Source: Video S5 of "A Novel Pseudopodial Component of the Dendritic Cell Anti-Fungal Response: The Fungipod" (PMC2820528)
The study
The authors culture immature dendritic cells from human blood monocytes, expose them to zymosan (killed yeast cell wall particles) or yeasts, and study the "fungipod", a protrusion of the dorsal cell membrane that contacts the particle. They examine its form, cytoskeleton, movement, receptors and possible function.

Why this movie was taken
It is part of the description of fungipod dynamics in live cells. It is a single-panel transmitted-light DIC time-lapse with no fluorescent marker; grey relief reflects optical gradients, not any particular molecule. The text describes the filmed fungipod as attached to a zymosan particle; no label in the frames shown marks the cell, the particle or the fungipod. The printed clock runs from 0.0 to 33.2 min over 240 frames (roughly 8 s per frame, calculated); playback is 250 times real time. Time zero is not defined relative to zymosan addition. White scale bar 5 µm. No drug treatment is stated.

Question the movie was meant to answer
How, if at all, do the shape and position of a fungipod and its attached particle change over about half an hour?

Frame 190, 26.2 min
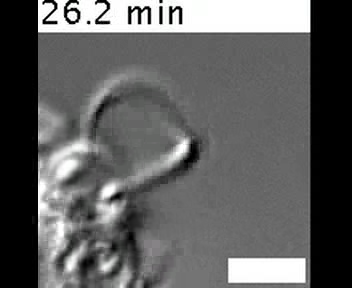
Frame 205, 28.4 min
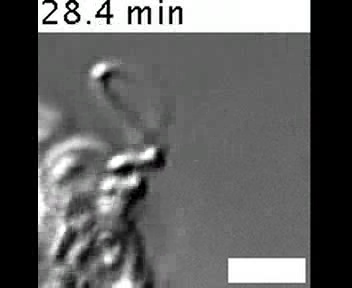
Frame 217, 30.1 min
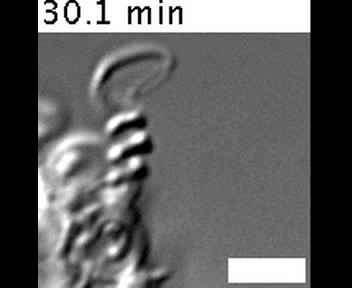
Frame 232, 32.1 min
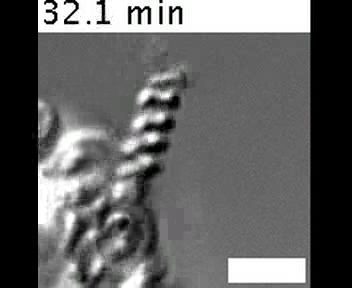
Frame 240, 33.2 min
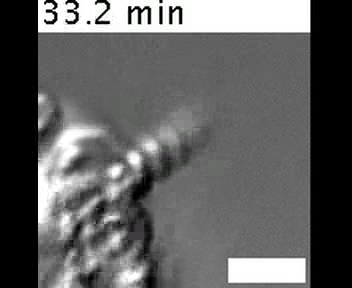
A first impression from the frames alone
The protrusion builds a regular multi-turn, probably helical stalk, about one band per minute. Seen: bars appear one after another until five to six stand about 1.5 µm apart. They have nearly equal width (about 2.7 µm) and the same slant, and the lower bands hold their places as the outer end advances. Inference: this looks like a coil more than random ruffling or pleating. Notes 13-15 took the stationary lower bands as evidence that bands are added at the outer end. That does not follow: a helix pushed from its root by a pure screw motion also keeps its outline fixed in space while its tip advances. A root-driven corkscrew, perhaps powered by actin assembly at the contact, is therefore as compatible with the frames as winding of a free sheet. Nothing in the background predicts a coil. Rotating and coiling filopodia are known in other cells, but a micrometre-scale ordered coil on a fungipod looks unusual.

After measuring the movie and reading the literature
A fungus-gripping cell arm winds into a coil
In one filmed event, an arm that an immune cell grows against a yeast particle sweeps around and then winds into a neat stack of five to six coils at about one per minute, something the authors had already pictured and named supercoiling.

Dendritic cells grow actin-rich arms, called fungipods, against yeast particles. Here one arm bends and sweeps for most of the movie, then winds into a neat stack. This is one event (n = 1), and a stack appears in 0 of 5 other movies sampled.

Some questions cannot be answered from this film. It shows one optical plane and no marks on the material, so a continuous helix, its handedness, the place where strand is added and the cause are all untested.

The stack itself is real. An automatic search never finds more than two evenly spaced bars in 49 earlier frames. It then counts two at frame 204, rising to six at frame 230, or 0.97 bars per minute. Bars lie 1.48 ± 0.07 µm apart and are mostly 2.3-2.7 µm wide, nearly all slanting one way. Established bars move little while new ones appear above them, although the base of the stack also shifts somewhat.

Each new bar can be watched forming. In three of three turns followed, a wide arm of the outer loop draws in to a short bar at the top. The bars are therefore best read as turns of one bent tube, not folds or beads.

The first reader argued that fixed bars do not reveal where material is added. That is right. A rigid corkscrew pushed from the root is nevertheless less likely, because the loop's reach shrinks over three sweeps, from about 231 to 207 to 195 px, with the axis near 125. Growth from the root with tightening remains open, and so does winding of a doubled-back arm, since both limbs of the loop seem to return to the stack.

Some measurements speak against a tidy account. Sweeps are unevenly timed, early recurrence is weak, and the published flow in other fungipods, 225 nm/s, is about three times what this coil needs.

The source paper already has the finding. It says fungipods grow with rotation and that constraint leads to 'kinking and even supercoiling', citing this movie. Figure 4H shows the same event with the zymosan below the coil. Figure 8 places actin growth at the zymosan end, so the root-driven idea is close to the authors' own. Filopodia were later found to rotate and coil through built-up twist.

What is left is small: a rate, a spacing and a shrinking loop in one event.

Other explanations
1) Rigid corkscrew pushed from the root, shape unchanged. For: fixed bars do allow it, as the first reader says. Against: the outer loop's reach shrinks over 3 sweeps; changing projection could mimic some of this. About 7%. Root growth with tightening belongs to the best explanation.
2) Winding of a fixed length from the outer end, with no growth. For: the loop shrinks as turns are added. Against: each turn needs about 5-6 µm of strand, while the loop outline falls by only about 3 µm by eye between frames 207 and 217. Projection error is large. About 10%.
3) Two-strand twist of a doubled-back fungipod. For: both limbs of the loop appear to meet the stack top in frames 207-208 and 216-217, and the authors' word 'supercoiling' would fit. Against: two touching strands at this spacing should slant about 55 degrees (calculated), and the lopsided loop seems to make a full sweep per bar. About 10%.
4) Separate folds, beads or ruffles. Against: one tube is seen drawing in to form each bar, with even spacing. About 3%.
5) Focus, compression or drift. Against: 0 of 49 control frames reach 3 regular bars, and the stack tilts as a unit at frames 231-238. Below 1%.

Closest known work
PMC2820528 (source; passages and Figures 1, 3, 4, 8, S4 opened): the same event, already named supercoiling and linked to growth with rotation under constraint. Left over: turn rate, bar spacing, loop shrinkage.
PMC8960877 (Leijnse et al. 2022; passages opened): nearest independent work. Filopodia of several cell types rotate, coil and buckle helically through twist in the actin shaft. Same principle; it differs in structure (thin filopodia) and, in the passages read, has no regular five- to six-turn stack.
PMC3605414 (helical fibre bundles in filopodia; not opened): theory.
PMC10497540 (protrusions coiling round fibres; not opened): coiling around an outside object, a different process.

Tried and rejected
A single sweep period: not supported, since lags of 7, 11 and 14 frames all appear late and the rightmost-extent trace is spoiled by debris. Steady circular sweeping for 25 min: withdrawn, because frames 91-180 show only weak recurrence (0.11-0.12).
Bar outlines merge in frames 231 and 233, so those values were set aside.
Contour-length balance from loop outlines: only suggestive because of projection.
Matching coil growth to the published flow rate: does not match, by about threefold.
Handedness: not assigned, since the focal position relative to the coil is unknown.

